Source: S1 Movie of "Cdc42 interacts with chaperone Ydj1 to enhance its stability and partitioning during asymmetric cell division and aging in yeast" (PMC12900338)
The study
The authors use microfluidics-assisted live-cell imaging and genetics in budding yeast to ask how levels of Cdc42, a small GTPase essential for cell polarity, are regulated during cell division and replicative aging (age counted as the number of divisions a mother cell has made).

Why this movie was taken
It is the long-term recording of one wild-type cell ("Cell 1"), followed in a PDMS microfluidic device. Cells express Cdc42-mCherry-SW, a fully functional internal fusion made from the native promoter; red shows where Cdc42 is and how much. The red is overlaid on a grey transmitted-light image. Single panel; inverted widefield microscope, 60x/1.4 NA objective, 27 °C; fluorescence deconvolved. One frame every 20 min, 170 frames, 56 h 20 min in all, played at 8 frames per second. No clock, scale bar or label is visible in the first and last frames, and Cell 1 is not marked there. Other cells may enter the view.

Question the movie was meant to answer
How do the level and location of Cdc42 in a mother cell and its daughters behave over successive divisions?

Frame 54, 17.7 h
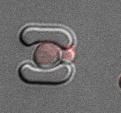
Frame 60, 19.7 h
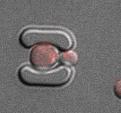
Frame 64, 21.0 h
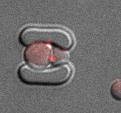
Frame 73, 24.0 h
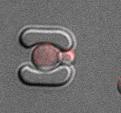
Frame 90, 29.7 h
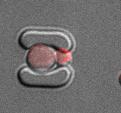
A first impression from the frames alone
Mother usually carries more diffuse Cdc42 than her nearly grown daughter. Before separation, the mother's body often outshines her large daughter. The contrast is clear at 15.7, 16.7, 20.7-21.0, 23.3, 28.7 and 38.0 h; the notes put the daughter near 60% of the mother on average and near a third at 21.0 h. A freely diffusing protein should equalise through the neck, so part of the Cdc42 pool may sit on a slowly exchanging mother compartment (endomembrane or cortex) or behind the septin barrier. This would let daughters start with less Cdc42. The contrast varies and is absent at 12.0, 14.3 and 19.7 h, so it is not a fixed ratio. Thinner daughters also give less widefield signal.

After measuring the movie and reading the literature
Mother yeast holds more Cdc42 than her daughter
In this one yeast mother, large daughters usually glowed about two thirds as brightly as she did for the polarity protein Cdc42 (dimmer in 25 of 28 divisions measured), which is the source paper's own reported result.

First, what could not be tested: there is no cytosolic reference, no raw z-stack and no second fluorescent movie (S2 is DIC only). This is one cell, and the mechanism is untested here.

What is seen: when this mother is about to part from, or has just parted from, a large daughter, her body is usually redder. With the red separated from the grey, the daughter was dimmer in 25 of 28 cycles and 41 of 45 frames from 9 to 45 h, at a median of 0.64 of the mother over frames. In the stated window it was 21 of 23 cycles. The reader's named frames hold (0.28 at 21.0 h, 0.41 at 28.7 h, 0.40 at 38.0 h), and so do the exceptions at 12.0, 14.3 and 19.7 h (0.90, 1.12, 1.10), although placement error there is large. The measure reverses for small polarised buds, above 1 in 15 of 19, so it does not simply favour the mother. Against the claim: a neighbour lineage was above 1 in 3 of 4 frames, and Cell 1 in 4 of 7 frames after 46 h, all confounded by polarised signal. The contrast also starts earlier than stated (6 of 6 frames before 9 h).

Thickness is the serious rival. Dividing by the radius ratio leaves 0.92 over frames (p=0.12) and 0.85 over cycles (21 of 28 below 1, p=0.011). Brightness does not track daughter size, but a power check shows that this test is weak with hand-read radii. The movie alone cannot separate less Cdc42 from a thinner cell.

The source paper reports this very finding. Its abstract says daughters inherit less Cdc42; Fig 3A plots 37 young and 37 old pairs, Fig 3B 7 symmetric final divisions; the text cites Cell 1. Confining Cdc42 to the plasma membrane abolishes the asymmetry (Fig 3D), which argues against the reader's cortex idea. Loss of Ydj1 abolishes it and loss of its farnesyl anchor weakens it (S3D). The reader's endomembrane guess is the authors' model, which they concede is indirectly supported. A septin barrier was not tested for Cdc42 in what I read.

Retention by the mother is a known kind of event: Pma1, and ER-membrane proteins behind a neck barrier. My searches found no other paper on mother-daughter Cdc42 amounts.

Verdict: observation confirmed for this one mother, interpretation partly supported, no novelty. The residue is a caveat that thickness may enlarge the apparent asymmetry.

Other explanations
1. Thinner daughter gives less widefield signal. For: median D/M 0.64 is close to the median radius ratio 0.67; after division by it, frames no longer differ from 1 (p=0.12); the paper's 7 symmetric last divisions have mother-sized daughters. Against: cycle-level corrected ratio still below 1 (0.85, p=0.011); in 9 daughters at 0.8 or more of the mother's radius, 8 are dimmer and 7 stay below 1 after correction, though three of these (34, 41, 104) are probably post-cytokinesis; ydj1-delta pairs are symmetric. Contributes: 0.6; sole cause in this movie: 0.2. 
2. Focus, display scaling or colour blocks. For: large frame-to-frame swings and wide jitter ranges. Against: the same measure reverses for small buds in 15 of 19. Sole cause: 0.05. 
3. Cell-cycle timing: residual bud or incipient-site Cdc42 shifts the ratio. For: small buds are brighter and S1 Fig shows the bud signal falling to a minimum at cytokinesis. Explains exceptions; compatible with the best explanation. 
4. Slow cortical diffusion or a septin barrier at the plasma membrane. Against: plasma-membrane-confined ritC is symmetric. No septin mutant was tested in what I read. About 0.1. 
5. Different turnover in mother and daughter. The authors find it unlikely for lack of evidence; untested here. About 0.1.

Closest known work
Nearest: PMC12900338 (source, opened): same cell, observation and endomembrane idea; it has more cells, raw data and mutants. Nothing biological is left as new.
PMC13327281 (correction, opened): Fig 4 caption only.
PMC12265609 (preprint): not in the open collection.
PMC4175738 (passages read): Pma1 accumulates in the mother and is largely absent from nascent daughters; same logic, other protein.
PMC4009826 (passages read): septin-, Bud1- and sphingolipid-dependent ER-membrane barrier; Sec61-GFP exchanges slowly through the neck while luminal GFP-HDEL does not. A precedent for the mechanism; in the passages read it does not measure Cdc42 amounts.
PMC12687462 (searched inside for Cdc42 and Ydj1, no match).
Saarikangas 2017 is known here only through the source and replies.

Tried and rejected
S2 Movie as negative control: DIC only, unusable. Rejecting thickness from lack of size dependence: first looked decisive, but the power check showed it is weak with hand-read radii. Age trend within 9-45 h: none, rho -0.03, p=0.86. Onset at frame 48: rejected, earlier daughters of Cell 1 were 0.40-0.61 in 6 of 6 frames. Left neighbour as a second lineage: above 1 in 3 of 4 frames, which goes against the claim but is confounded by crowding and polarised signal. Exceptions as true symmetric divisions: not resolvable, jitter ranges too wide.

